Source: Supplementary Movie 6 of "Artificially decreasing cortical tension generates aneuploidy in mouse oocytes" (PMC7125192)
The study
The authors change the tension of the cortex in mouse oocytes and follow the spindle and chromosomes during meiosis I. They also use a laser to cut the cytoplasmic actin network, to ask whether it transmits forces to the chromosomes.

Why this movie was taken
It is part of the laser ablation series. It shows one live control oocyte 3 h after nuclear envelope breakdown; other movies in the series use a later stage, 6 h 30 min. The cut is a line about 15 µm long in the cytoplasm, beyond a spindle pole and not within the spindle; it is not marked in the frames. Histone(H2B)-GFP labels chromosomes and a very low dose of EB3-GFP labels the spindle (microtubule plus ends); both appear in the same grey channel. Single panel, one confocal plane, 4 frames: the first before ablation, then one every 20 s for 1 min. Scale bar 10 µm.

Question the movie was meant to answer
At this stage, does the arrangement of the chromosomes change in the minute after the cut, and if so, how?

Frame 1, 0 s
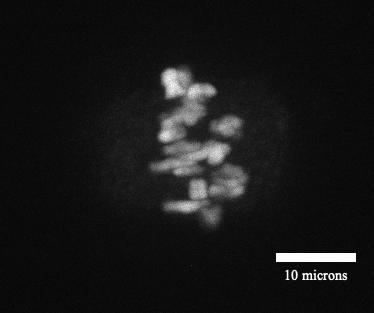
This is a mouse oocyte in meiosis I, in which 20 bivalents (paired homologous chromosomes) must be aligned on a spindle built without centrosomes. Motors and kinetochores move the bivalents toward the equator; in mouse oocytes the spindle normally becomes bipolar before kinetochores attach stably [PMC12214816]. Around the spindle lies a cytoplasmic actin cage that anchors it to the cortex and can exert pulling forces at its poles [PMC8077531]. It could carry cortical force on to the chromosomes. Cutting it beyond one pole tests this: if it holds tension at this stage, the chromosomes should shift or change their spread within seconds, whereas little change would suggest weak coupling now.

Before the cut, the oocyte looks like prometaphase I, with congression under way but incomplete. H2B-GFP shows the bivalents in a loose belt about 20 µm long and 12 µm wide, some clearly offset toward one pole. Faint EB3-GFP fills a blunt oval around them, about 22 µm long and 18 µm wide, so the spindle is short and broad and its axis runs across the belt; its poles are not focused enough to place precisely. Several bivalents are drawn out into rods along that axis, probably under opposing pulls, while others are compact or seen end-on. One confocal plane cannot show all 20 bivalents.

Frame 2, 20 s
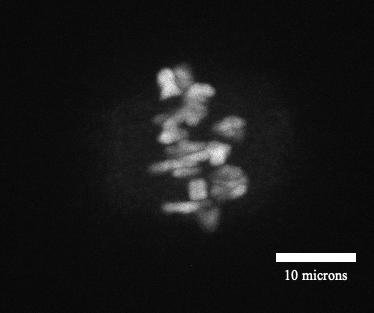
In the first 20 s after the cut, the bivalents keep essentially the same arrangement. The belt neither shifts as a whole toward or away from a pole nor tightens, and its outermost members along the spindle axis span almost the same width. The long central rod and the compact bivalent below it stay within about 0.2 µm of their places, so the microtubule forces holding them were probably not much disturbed.

A few bivalents move individually. The bright one at one end of the belt steps about 0.5 µm toward the nearer pole and separates from its dimmer neighbour, while the isolated bivalent and some in the upper part of the belt move 0.2 to 0.3 µm the other way. The dim bivalents at the two ends of the belt each edge outward by about 0.3 µm, which could be tilting through the focal plane. These opposite displacements look more like local kinetochore and motor activity than a common pull, and they are similar in size to those in the series' uncut oocyte (at 6 h 30 min). EB3-GFP keeps its brightness on both sides of the belt, so no loss of spindle signal marks where the laser acted. So far nothing suggests that the chromosomes were held by tension in the cut region, but with a single pre-cut frame a small release cannot be separated from normal prometaphase jostling.

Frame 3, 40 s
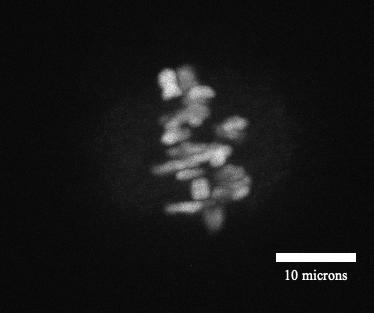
Between 20 and 40 s after the cut, the bivalents still keep their arrangement. Most move together along the spindle axis, toward the side holding the isolated bivalent, by about 0.3 µm on average. The lone dim bivalent at one end of the belt goes farthest, about 0.6 µm, while the rod beside the bright bivalent and the thick end of the long central rod hardly follow. The extent of the belt along the axis stays near 12 to 13 µm, so the chromosomes are neither gathering at the equator nor scattering. The EB3-GFP oval moves the same way by a similar amount, so the spindle and its chromosomes probably moved as a unit, though stage or whole-oocyte drift would look similar. Because the cut is unmarked, the shift cannot be read as movement toward or away from it.

Within the belt, the short rod separates more clearly from the long central one, the offset cluster shows more distinct lobes, and the isolated bivalent starts to show a second lobe. These changes fit small local movements or tilting through the focal plane. The lack of reorganization by 40 s gives no sign that actin beyond the pole is holding the chromosomes apart at this stage, provided that the cut took effect.

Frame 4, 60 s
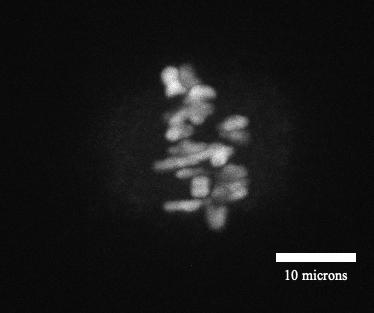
One minute after the cut, the bivalents still form the same loose prometaphase belt. Its extent along the spindle axis is within about half a micron of its earlier value, and the long rods are neither shortened nor dispersed, so spindle microtubules are probably still holding the chromosomes much as before.

The latest movement is mainly a turn of the belt by about 1.5°, with a shift of about 0.2 µm across the spindle toward the end with the bright bivalent. The bright bivalent moves about 0.4 µm along the axis, back toward the belt, while part of the offset cluster moves up to about 0.3 µm the opposite way; the lower rod hardly moves along the axis. The spindle and its chromosomes probably tilted together, but the bright bivalent's two neighbours and the lone dim bivalent do not follow the turn, so local kinetochore and motor activity probably contributes. The isolated bivalent now resolves clearly into two lobes, perhaps by tilting through the focal plane.

For this oocyte, the answer is no clear rearrangement within a minute. In the companion control cut at 6 h 30 min, the chromosome mass narrows by about 2.5 µm in the same time; a change of that size is absent here. That fits weak actin-to-chromosome coupling at 3 h. However, EB3-GFP in that companion dims by more than half on one side of the chromosomes just after the cut, and no such mark appears here, so the movie does not show that the network was severed.

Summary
In mouse meiosis I, kinetochores and motors on an acentrosomal spindle move bivalents toward the equator, while cytoplasmic actin may carry cortical forces to the poles. The cut beyond one pole tests that link.

At 0 s, before the cut, the bivalents sit in a loose prometaphase belt, about 20 µm long and 12 µm wide along the spindle axis, on a short, blunt spindle that EB3-GFP shows as an oval about 22 by 18 µm. Some bivalents are stretched rods, while others are compact or offset. By 20 s, the bright bivalent at one end has stepped about half a micron toward the nearer pole and the isolated bivalent about 0.3 µm the other way, while the belt as a whole has not moved. Between 20 and 40 s, most bivalents shift together by about 0.3 µm and the EB3-GFP oval moves with them, so the spindle or the whole oocyte probably moved. By 60 s, the belt has turned by about 1.5°, with some individual motion. Its width along the axis barely changes and its length grows by only about half a micron, so the forces organizing it were probably not strongly disturbed.

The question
In this oocyte, the arrangement does not clearly change in the minute after the cut. Frames at 0, 20, 40 and 60 s show the same bivalents in nearly the same order, with the spread along the spindle axis staying between 12 and 13 µm. The bivalents neither gather at the equator nor scatter; individual movements stay below about 1 µm. In the same series, a control cut at 6 h 30 min narrows from about 12.5 to 10 µm within the minute, starting in the first 20 s, while an uncut oocyte at that stage does not narrow. The 3 h oocyte behaves like the uncut one.

The movie answers the question partly. It excludes a large in-plane rearrangement, but one confocal plane and one pre-cut frame cannot exclude a small response. It also cannot show that the network was severed: actin is not labelled, and the one-sided loss of EB3-GFP seen after the 6 h 30 min cut, probably bleaching by the laser, is absent here. The cut may have been farther away, out of plane or weaker. Weak actin coupling at this stage is therefore an inference.

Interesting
First, the isolated bivalent moves outward in every interval, by 0.7 to 0.9 µm overall, but 0.4 to 0.5 µm of that is the shared shift, and some bivalents on the other side of the belt move just as far the same way. Only about 0.3 µm is its own. It ends as two lobes, either one bivalent tilting or two separating in projection. Confidence is high for the movement and low for the rest. Fast z-stacks with labelled kinetochores would tell.

Second, the bright bivalent at one end steps out about 0.5 µm by 20 s and is back at its starting place by 60 s, but the return is largely explained by the shared shift and turn. Relative to the belt it keeps its poleward offset, so this looks more like one step than an oscillation. Confidence is moderate for the step and low for its cause, which could be a kinetochore pull or a local response to the cut. Imaging every 2 s before and after the cut, with pole markers to subtract spindle motion, would test it.

Third, rods coexist with compact bivalents. The rods may be bioriented and under tension, with the others not yet stretched; in mouse oocytes, chromosomes moving to the inner part of the equator are known to stretch earlier than those staying in the outer part [PMC12457643]. The longest rod here lies near the middle, but another lies near one end. Confidence is moderate, because orientation and overlap can mimic both shapes; the longest rod, 10 to 11 µm with its bright thick end, may be two bivalents. Measuring inter-kinetochore distance in 3D, then fixing and staining cold-stable microtubules, would test this.

